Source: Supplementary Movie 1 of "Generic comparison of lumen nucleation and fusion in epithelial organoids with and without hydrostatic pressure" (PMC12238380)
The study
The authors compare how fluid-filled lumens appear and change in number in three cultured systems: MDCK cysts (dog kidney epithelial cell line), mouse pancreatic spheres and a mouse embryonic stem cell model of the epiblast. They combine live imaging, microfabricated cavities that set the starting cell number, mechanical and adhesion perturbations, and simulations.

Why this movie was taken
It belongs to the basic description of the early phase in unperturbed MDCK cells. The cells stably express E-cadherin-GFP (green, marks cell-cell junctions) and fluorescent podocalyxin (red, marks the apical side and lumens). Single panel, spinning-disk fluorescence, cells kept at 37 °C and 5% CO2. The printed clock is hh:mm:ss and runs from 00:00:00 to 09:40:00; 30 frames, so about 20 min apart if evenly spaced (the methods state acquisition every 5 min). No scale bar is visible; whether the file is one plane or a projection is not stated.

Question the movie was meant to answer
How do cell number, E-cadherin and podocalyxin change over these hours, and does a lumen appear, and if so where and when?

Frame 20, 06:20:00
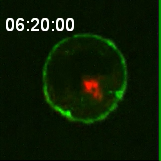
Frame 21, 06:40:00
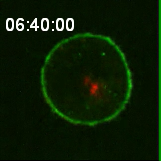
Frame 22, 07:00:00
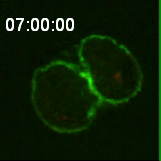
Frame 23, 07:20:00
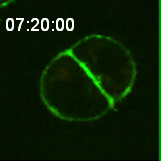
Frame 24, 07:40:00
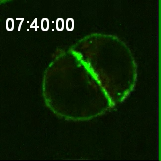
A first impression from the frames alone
Podocalyxin store nearly vanishes through division, then rebuilds at the contact about 1-1.5 h later. Frames: the store is bright at 6:20, breaks up at 6:40, is only two weak foci at 7:00 and barely visible haze at 7:20-7:40. It reappears at the contact at 8:00 and is again as prominent as before mitosis by 8:40-9:00. Established: MDCK cells carry apical cargo in recycling endosomes to the first contact, and endosomes often disperse in mitosis. Inference: the cell may dissolve a preformed apical compartment, distribute it as vesicles too diffuse to see, and reassemble it, so that much of the first apical membrane is inherited. New synthesis, degradation of the old pool, or the pool leaving this plane would look the same.

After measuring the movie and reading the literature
Apical protein store leaves view during cell division
In the one dividing kidney cell filmed, a bright internal store of an apical protein drops out of view and then builds up where the two daughters touch, but the paper's own figure of that cell shows a bright store in one daughter during the gap, so complete dissolution is unlikely.

What is missing comes first: z-stacks, the 5 min frames and photoconversion would decide this question, and none is available. The case is one dividing cell, in one image per time.

Before its first lumen, an MDCK cell must collect apical membrane and send it to one place. Here a lone cell holds a bright podocalyxin store, divides, and later shows podocalyxin at the middle of the new contact. The first reader suggested that the cell dissolves the store, shares it as invisible vesicles and rebuilds it.

The drop is real in the pixels. The visible pool falls from 41,730 at 6:20 to 1,365 at 7:00 and zero at 7:20-7:40, then recovers to 27,922 at 8:20 and 45,545 at 8:40. Background and haze stay level, so bleaching and scaling do not explain it. The store is in pieces at 6:40, with one weak focus in each daughter at 7:00.

Whether it left the cell's volume or only the view is the issue. Figure 3b is captioned as this movie, and five of its six panels match this cell by eye. The sixth, 40 min after junction formation, shows a bright compact focus in one of the two daughters, where movie frames at 7:20 and 7:40 show none. It is one panel, at an unstated plane and minute, with its own contrast; the focus looks smaller than the earlier store. It argues against complete dissolution but allows partial dispersal. In Movie 2, two of two undivided cells also lose and regain their pools, so loss from view does not require mitosis, although that could be trafficking as well as focus.

One measurement goes against a focus account: the neighbouring cyst jumps in and out of view only later, at 8:20-9:40, and its red strip is flat from 6:20 to 7:40.

I put compact pieces mostly out of view at about 65%, partial dispersal with a remnant at about 22% and complete dissolution at about 8%. Even full dispersal would raise the haze by only about 1.5 grey levels (inference), too little to detect here.

The delivery step is known: podocalyxin compartments from both MDCK daughters move to the bridge and fuse 1-10 h after metaphase-anaphase (PMC4822036), and large compartments can deliver apical surface in bulk (PMC13547361). Supplementary Fig. 3a, opened on re-check, shows a finished MDCK contact at one time and does not bear on the gap. What is left, how a pre-mitotic store is inherited, remains untested.

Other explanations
1. Complete dissolution into diffuse vesicles and reassembly (first reader), about 8%. For: pieces at 6:40, haze at 7:20-7:40, no plane jump seen in the gap. Against: compact focus in Fig. 3b at 00:40. The image cannot measure it: a spherical store of 408 px cross-section and mean about 100 spread through the cell would add about 1.5 grey levels (my estimate), inside the 3.2-5.8 range.
2. Partial dispersal with a smaller compact remnant as the main cause, about 22% (raised on re-check). For: the figure's focus looks smaller; several pieces at 6:40; foci of only 32 and 19 at 7:00. Against: no volume data either way.
3. Degradation and new synthesis, about 2%. Against: 1,497 to 27,922 in 20 min and a compact focus in the gap.
4. Bleaching, dimming or display scaling, about 1%. Against: constant background and haze, and the signal returns.
5. Surface podocalyxin internalised after telophase feeds the contact, about 2% as the sole cause; published in MDCK (PMC4822036) and may contribute to the return.

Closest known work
Nearest: PMC4822036 (passages opened). Live GFP-podocalyxin in MDCK: plasma membrane and vesicles in first metaphase, recycling compartments in telophase, then compartments of both daughters move to the bridge; fusion 1-10 h after metaphase-anaphase. Same: vesicular podocalyxin in mitosis, compartments in both daughters, later arrival at the contact. Different: no large internal store before mitosis in the passages read. Left as new: only the fate of such a store through division, which this movie does not settle.
PMC13547361 (passages opened): large podocalyxin-bearing vacuolar compartments deliver a preassembled apical surface to the contact in MDCK. Different: no fate through mitosis in the passages found.
PMC4976216 (listing only): FIP5 apical endosomes targeted to the midbody through cingulin.
PMC11609601 (listing only): inverted two-cell polarity, endocytosis, then delivery to the contact.
PMC3989674 (not in the open collection): FIP5 phosphorylation in mitosis, not checked.

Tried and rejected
Whole-cell red as a conservation test: rejected (one image per time, membrane edges and compression add red, late masks include extra area).
Cytoplasmic haze as a test of dispersal: uninformative, the expected rise lies within the frame-to-frame range.
Movie 2 division as a control: its divisions come after podocalyxin has reached the shared lumen.
Neighbour's jumps as proof of a plane change in the gap: rejected; they occur at 8:20-9:40 and the red strip is flat from 6:20 to 7:40.
Pixel overlay of Fig. 3b on the movie: not possible, so the match is by eye. A check returned nothing and was replaced by a check. A check's mask failed and its numbers are unused.

